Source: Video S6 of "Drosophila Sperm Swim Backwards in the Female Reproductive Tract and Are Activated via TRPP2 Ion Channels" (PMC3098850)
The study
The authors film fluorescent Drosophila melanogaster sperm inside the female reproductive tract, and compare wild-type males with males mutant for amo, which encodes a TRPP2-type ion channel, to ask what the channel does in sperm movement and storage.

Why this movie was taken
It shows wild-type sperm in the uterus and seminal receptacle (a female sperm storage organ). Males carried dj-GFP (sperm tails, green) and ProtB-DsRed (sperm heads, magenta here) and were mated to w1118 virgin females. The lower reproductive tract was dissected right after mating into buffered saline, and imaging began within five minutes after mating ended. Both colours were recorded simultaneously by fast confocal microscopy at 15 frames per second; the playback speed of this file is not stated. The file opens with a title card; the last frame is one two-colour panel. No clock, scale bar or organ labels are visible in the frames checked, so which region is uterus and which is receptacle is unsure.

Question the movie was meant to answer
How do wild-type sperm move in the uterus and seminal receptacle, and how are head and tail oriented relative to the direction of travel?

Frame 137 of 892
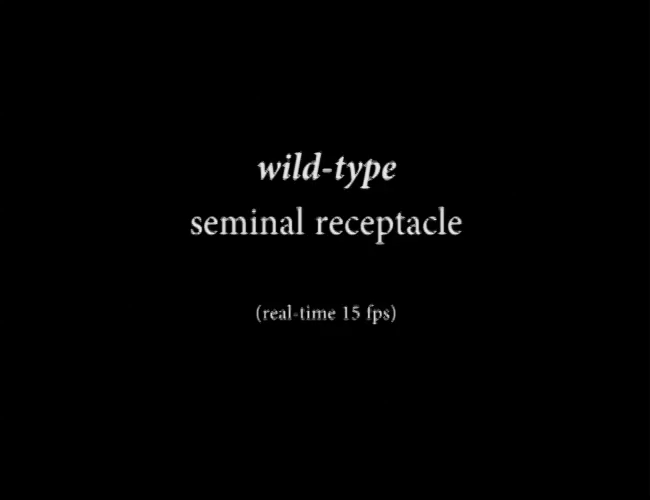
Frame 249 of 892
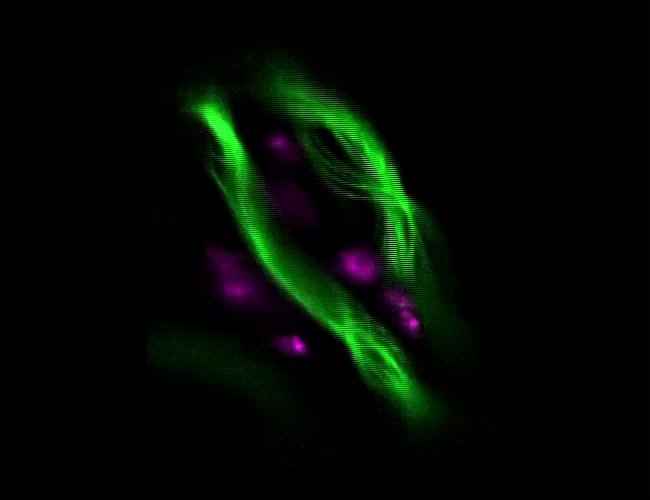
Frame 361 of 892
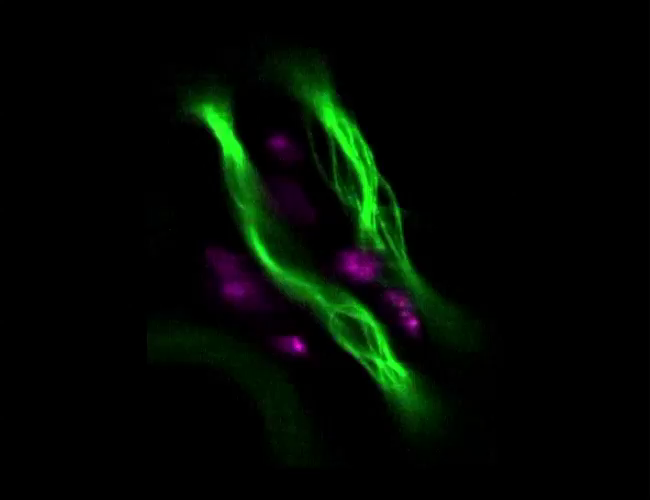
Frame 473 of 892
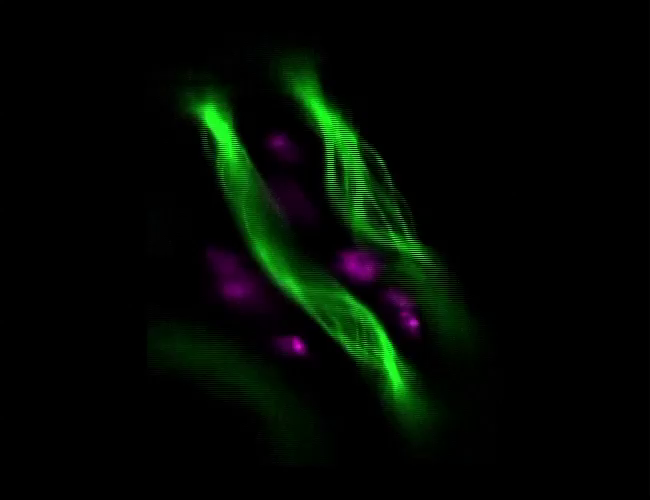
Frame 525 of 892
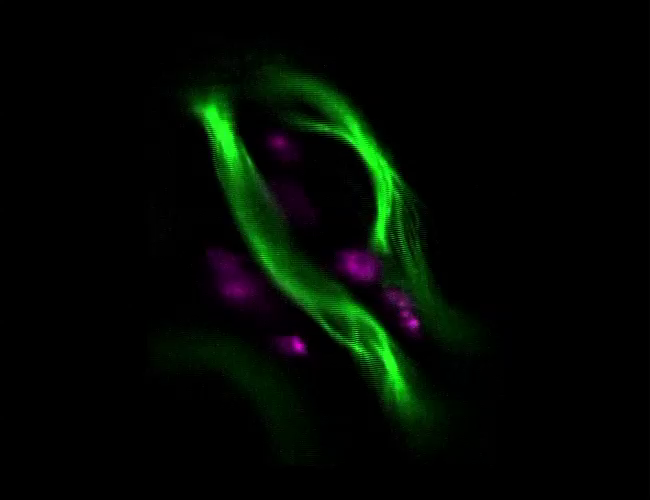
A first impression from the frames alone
Packed tails beat collectively in bouts that stop, restart and fade together. Seen: collective bends pass along the stretch in one apparent direction at up to about 2–2.5 per second. They stall for over 2 s (about frames 357–397), resume, and run down again after about frame 482 into a slowly deepening arch. Inference: many sperm share a rhythm, through mechanical coupling, jamming and release, or a shared chemical signal. An equally interesting alternative is that the true beat drifts past a multiple of the recording rate, so that it only looks still or reversed. Either way, the change is shared by many tails, and the background does not mention bouts.

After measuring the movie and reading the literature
Stored fly sperm wave together, stop, then restart
In one 20-second clip of one fruit fly's sperm-storage tube, a loose bundle of sperm tails passes bending waves one way at about two per second, stops for two to three seconds, restarts once and stops again; at 15 frames per second the film cannot tell a true stop from beating matched to the camera.

The test that would settle this, filming faster than the beat, cannot be run on these files, and there is only one suitable stretch: one loose arm in one animal, with two stops and one restart.

In the receptacle clip of Video S6 two arms of the storage tube lie side by side, one packed and one loose enough to show a thick bundle and thin tails bending. Motion in the loose arm falls by more than half near frame 360, recovers near 400 and falls again near 483. The drop is also present in clean frames 0.4 s apart, free of the interlacing found in two of every three kept frames. The packed arm does not change at the first stop but is 22-30% quieter at the second, so only the first is confined to the loose arm. Steady intensity and fixed landmarks argue against drift, bleaching and focus loss.

During bouts, bends travel one way in 98% of steps, against 50% when time is shuffled, at about 1.6-2.1 per second. Even fields alone confirm the direction but give about 1 per second, so the rate is less secure. During both stops net progress is close to nil. Some thin tails still move.

What it means is less certain. Sperm taken from the uterus beat about 15 times per second; a second group measured 15.0. The camera took 15 pictures per second, so such a beat would look frozen, and one at 17 would look like a slow wave. Three measurements fit that rival: the first stop holds a fixed bend, the wave slows for two seconds before it, and slight negative rates occur within stops. Against it, the bundle would have to stay matched to the camera for over two seconds, twice, without sustained reversal, and the second stop shows a weaker bend. I favour a real halt of a slow, large wave (about 0.55) over the strobe effect (0.3). The fast, small beat cannot be judged.

Seen: a shared one-way wave that appears to stop and restart. Untested: agreement between single tails, coupling, and cause. Jamming or a chemical signal has no support here. Video S1's packed receptacle shows no stop, and no other movie opened has a loose bundle. The passages and Figures 3 and 4 of the paper do not mention bouts. Synchronising flagella are well known; the nearest fly study opened measured released sperm only.

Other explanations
(1) Strobe effect, 0.3. FOR: the paper's Figure 4A gives about 15 Hz for wild-type uterine sperm and another laboratory 15.0 Hz, equal to the 15 frames/s here; static bend, slowing before the first stop and small negative rates. AGAINST: it needs the bundle to stay within roughly 0.3 Hz of 15 Hz for over 2 s, twice, then return to the same side; no sustained reversal; weaker bend in the second stop (0.56 against mostly 1.2-2.0 in bouts, one bout window 0.82).
(2) Bundle leaves the plane or bends toward the viewer, 0.1. FOR: one optical section; the thick bundle fades low in the arm during the first stop. AGAINST: intensity steady, tails sharp.
(3) Wall contraction, drift or general run-down of the dissected tissue, 0.05. FOR: both arms are quieter in the second stop. AGAINST: fixed bodies do not move; the first stop spares the packed arm and motion resumes.
(4) Editing or interlacing: present throughout but cannot stop one arm alone; below 0.02.

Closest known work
Nearest opened: PMC5765343 (passages): 300 frames/s film of Drosophila sperm, 6.0 Hz before and 15.0 Hz after transfer, plus a whole-area motion index; released sperm, no stop-start analysis and not inside the receptacle. Left as new: seconds-long stops and restart of a shared wave inside the receptacle. PMC3098850 (source, opened): same movie, no bouts in the passages read. PMC5908526 (opened, passages): simulated sperm flagella synchronise into clusters and frequency variation breaks synchrony; not Drosophila, storage or pauses. PMC10847118 (opened, passages): receptacle ultrastructure, no motility analysis found. PMC12059139 (opened, passages): beat of isolated tails from males. PMC4528573 (abstract only): Volvox metachronal waves with periodic loss of synchrony. PMC4664960 (abstract only): bird sperm quiescent in storage tubules. From memory only, untested: Yang and Lu 2011 on Drosophila sperm motility in the tract, and older reports of slow large waves on insect sperm; either may already describe this.

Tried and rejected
Measurements against or limiting my reading: even fields alone gave about half the wave rate; the packed arm quietens by 22-30% at the second stop and correlates weakly with the loose arm (r 0.26-0.37), so independence holds only for the first stop; the first stop holds a static bend, the rate slows before it, and small negative rates occur; residual motion in the first stop is not zero (thin side 0.70 in dim signal, thick side 0.31), so the stop applies to the bundle wave, not to every tail; bundle width barely changes (10.2-11.6 px), so loss of bundling was not shown. First region boxes were misplaced and discarded. Splitting fields cannot test the strobe rival.

